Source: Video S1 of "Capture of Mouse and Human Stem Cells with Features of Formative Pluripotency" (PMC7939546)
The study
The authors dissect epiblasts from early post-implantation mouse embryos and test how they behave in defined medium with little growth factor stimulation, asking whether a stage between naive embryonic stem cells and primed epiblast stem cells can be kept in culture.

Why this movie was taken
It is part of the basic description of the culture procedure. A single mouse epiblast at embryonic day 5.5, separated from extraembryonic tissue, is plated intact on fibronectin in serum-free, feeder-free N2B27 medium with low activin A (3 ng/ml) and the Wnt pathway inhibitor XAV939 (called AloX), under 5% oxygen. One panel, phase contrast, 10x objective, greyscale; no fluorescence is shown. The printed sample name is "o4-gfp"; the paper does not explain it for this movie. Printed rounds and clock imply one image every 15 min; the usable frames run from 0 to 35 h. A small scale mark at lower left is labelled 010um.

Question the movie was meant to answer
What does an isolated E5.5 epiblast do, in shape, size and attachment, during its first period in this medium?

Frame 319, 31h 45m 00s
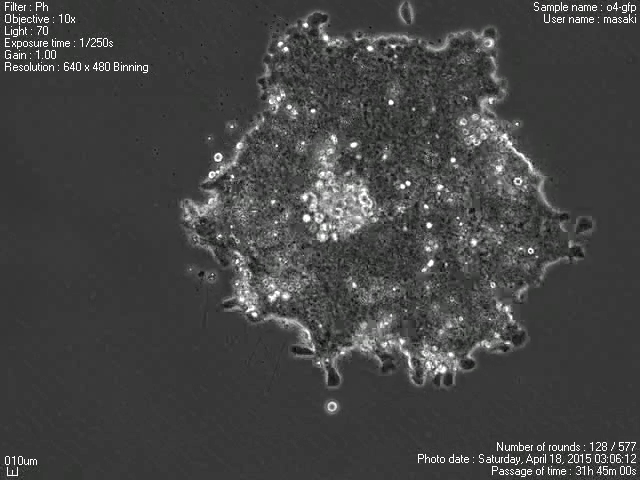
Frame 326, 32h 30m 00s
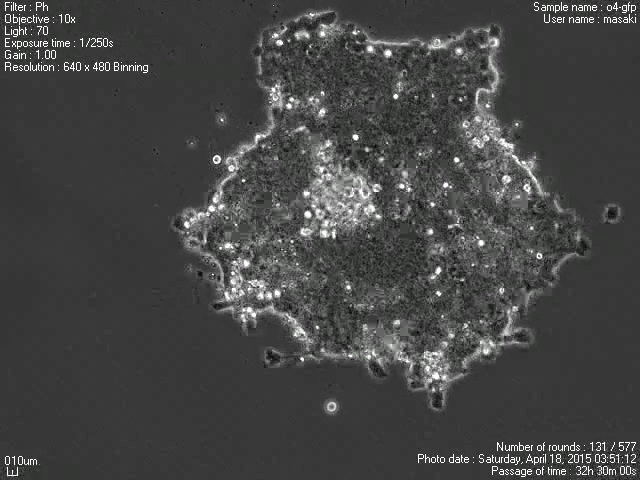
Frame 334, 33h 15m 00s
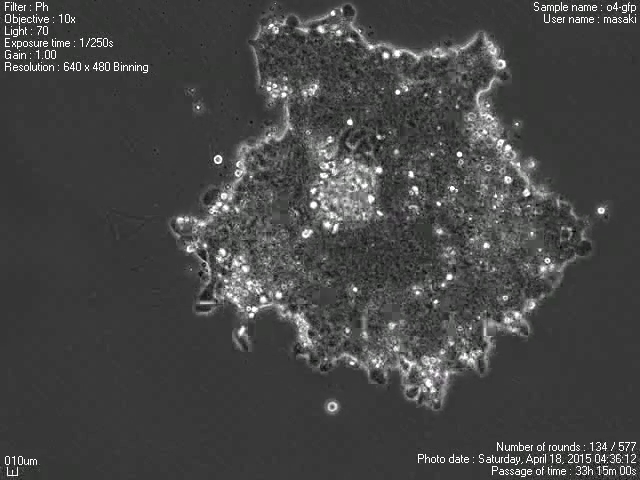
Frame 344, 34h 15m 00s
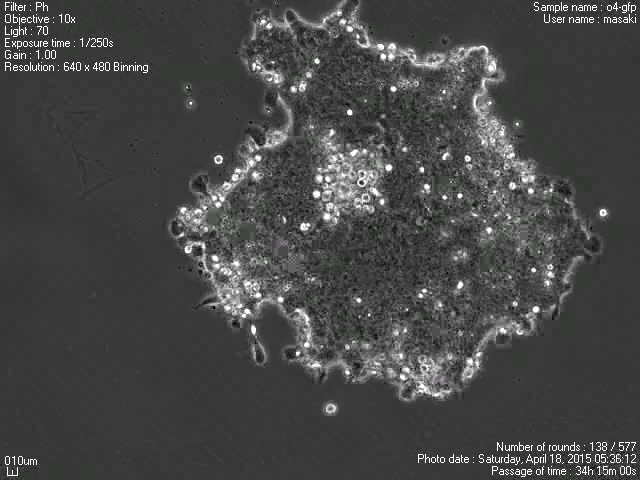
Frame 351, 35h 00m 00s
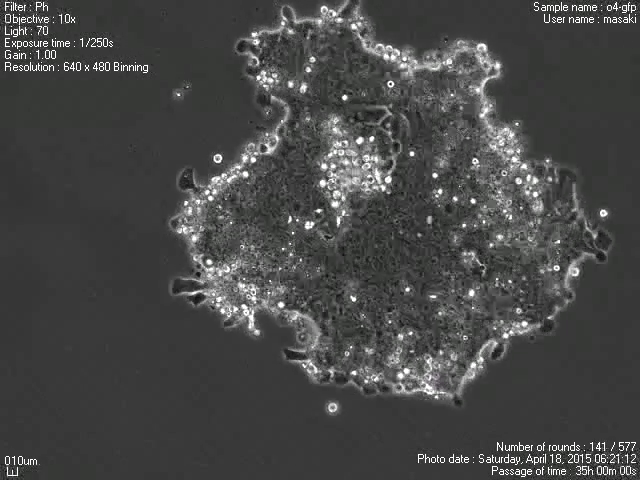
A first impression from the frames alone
The stacked mound moves toward the waisted lobe as a unit late in the movie. Seen: after staying almost in place from about 30h to 31h45, the mound shifts by roughly 30 µm (by eye) toward the waisted lobe by 35h. The rounded cell on the dish and the notch cluster hardly move, so stage drift is unlikely. A short tail and a few bright fragments lie behind the mound, and dark curved outlines appear on its forward and flanking side. The notes treated it as a static remnant that loosens. Inference: the mound may be carried by flow of the sheet beneath it, pulled by contraction at the waist, or may crawl as an upper layer. Each implies mechanical activity in the tissue interior as well as at the rim.

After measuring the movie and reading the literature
Leftover cell heap joins a sheet stream
In one film of one early mouse embryo piece spreading into a sheet, the heap of cells left near its middle pauses for about two hours and then moves roughly 30 micrometres as a block toward one lobe, along with the sheet just ahead of it but not the sheet on either side.

What could not be tested comes first: there is one explant, one heap and one movie, in phase contrast without markers, so cause and layering are open, and repetition cannot be checked.

An isolated E5.5 mouse epiblast attaches and spreads as a sheet, leaving a heap of bright rounded bodies near its middle. The reader saw the heap shift late toward the lobe above the waist. It does. I used one settled frame per 15-min round. The heap hardly moves in rounds 120-128, then travels +15,-31 px, about 34 um, by 35 h; the outline centroid agrees. Three of three marks outside the sheet stay put and a synthetic shift is recovered. Eight of eight bodies followed in the heap move 24-32 px upward, though a few fragments lag. The reader's notch mark is poor: tissue there moves too.

Compared with the sheet at the same height on both sides, the heap moves toward the lobe in 11 of 11 rounds after onset but 15 of 29 before; the change at round 129 survives a block bootstrap that allows for choosing the split (p = 0.007). The speed difference is 2.4 px per round, about 10 um/h.

What carries it? The sheet flows outward throughout. During the pause the heap sits where that flow divides. A stream toward the lobe already existed ahead and to its right; later its axis passes through the heap, the tissue behind stops, and the heap moves with the tissue ahead. My inference is that the heap rides on the sheet and was taken into this stream, the reader's first option.

Several measurements limit this. Smooth spreading of the whole sheet predicts almost no movement. At the heap's height the moving zone is no wider than the heap, so crawling of an upper layer is not excluded, and thin outlines, perhaps a cell front, appear ahead of it soon after onset. Speed differences as large occur elsewhere in the sheet (4% of test positions), so the stream is ordinary unevenness. Waist contraction is weakly supported: widening stops but narrowing is not measurable.

The paper shows the movie as initial outgrowth and reports none of this. The nearest opened paper describes aggregates spreading as films around a central mound (PMC5691206). What remains new is a measured sideways shift of the mound in one epiblast outgrowth: real, but modest.

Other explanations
1. Mound, or cells at its front, crawls as an upper layer. For: side shear within 20-40 px; moving zone at that height no wider than the mound; thin front-like outlines from about round 131. Against: the sheet ahead flows as fast in a zone about 120 px wide, wider than the mound; 1 isolated body ahead goes faster, -50 px, though another further ahead goes slower, -15; outlines appear 2-3 rounds after onset. Phase contrast cannot decide. 22%.
2. Pull from waist contraction. For: waist stops widening at the same round (216->267 px by round 128, then 260-267); left edge indents over rounds 130-134 by eye. Against: no measurable narrowing (coarse mask; edge trace in a check too noisy to use). 11%.
3. Sheet loosening, gaps letting the mound slide. Two patch textures (std 11-21) are unlike bare dish (0.6), but codec blocks weaken this. 4%.
4. Lower margin retracts. Against: median lower edge advances, y 367->391. 2%.
5. Drift, codec or body turnover. Against: fixed marks, synthetic control, 8 of 8 persistent bodies. 1%.

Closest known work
Nearest, opened (passages): PMC5691206. Aggregates on fibronectin spread as a monolayer film around a remaining central mound, with permeation and slippage. Same geometry and substrate; differs in cell type (sarcoma) and radial treatment. LEFT AS NEW: a measured sideways shift of the mound, in one epiblast explant.
PMC11285874 (opened, passages): PIV of cell aggregates with monolayer; tissue convection about 15 um/h adds to crawling. Same idea and similar speed; differs in inward, cyclic flow on micropatterns.
PMC9943890 (opened, passages): freely expanding T84 colonies, core and edge tracked; differs in rotation and no mound.
PMC6110746 (abstract only): followers shape leaders within a force length. PMC9857087 (abstract only): EpiSC colony centre has fewer matrix contacts.
Searches for epiblast or ICM explants gave no tracked mound; paywalled work was out of reach.

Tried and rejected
General affine spreading as the whole cause: +4,+2 px predicted against +15,-31. Stage drift and body turnover: rejected. Waist narrowing: plateau only; finer edge trace too noisy. Lower-margin retraction: rejected. A stream unique to the mound: rejected, since similar excesses occur elsewhere and a stream existed ahead before onset; my earlier wording that the stream appears abruptly is dropped, only the mound's joining of it is abrupt. Bare gaps at the outlines: unsettled. The upper margin leaves the field, so lobe speed and true sheet centroid could not be measured.

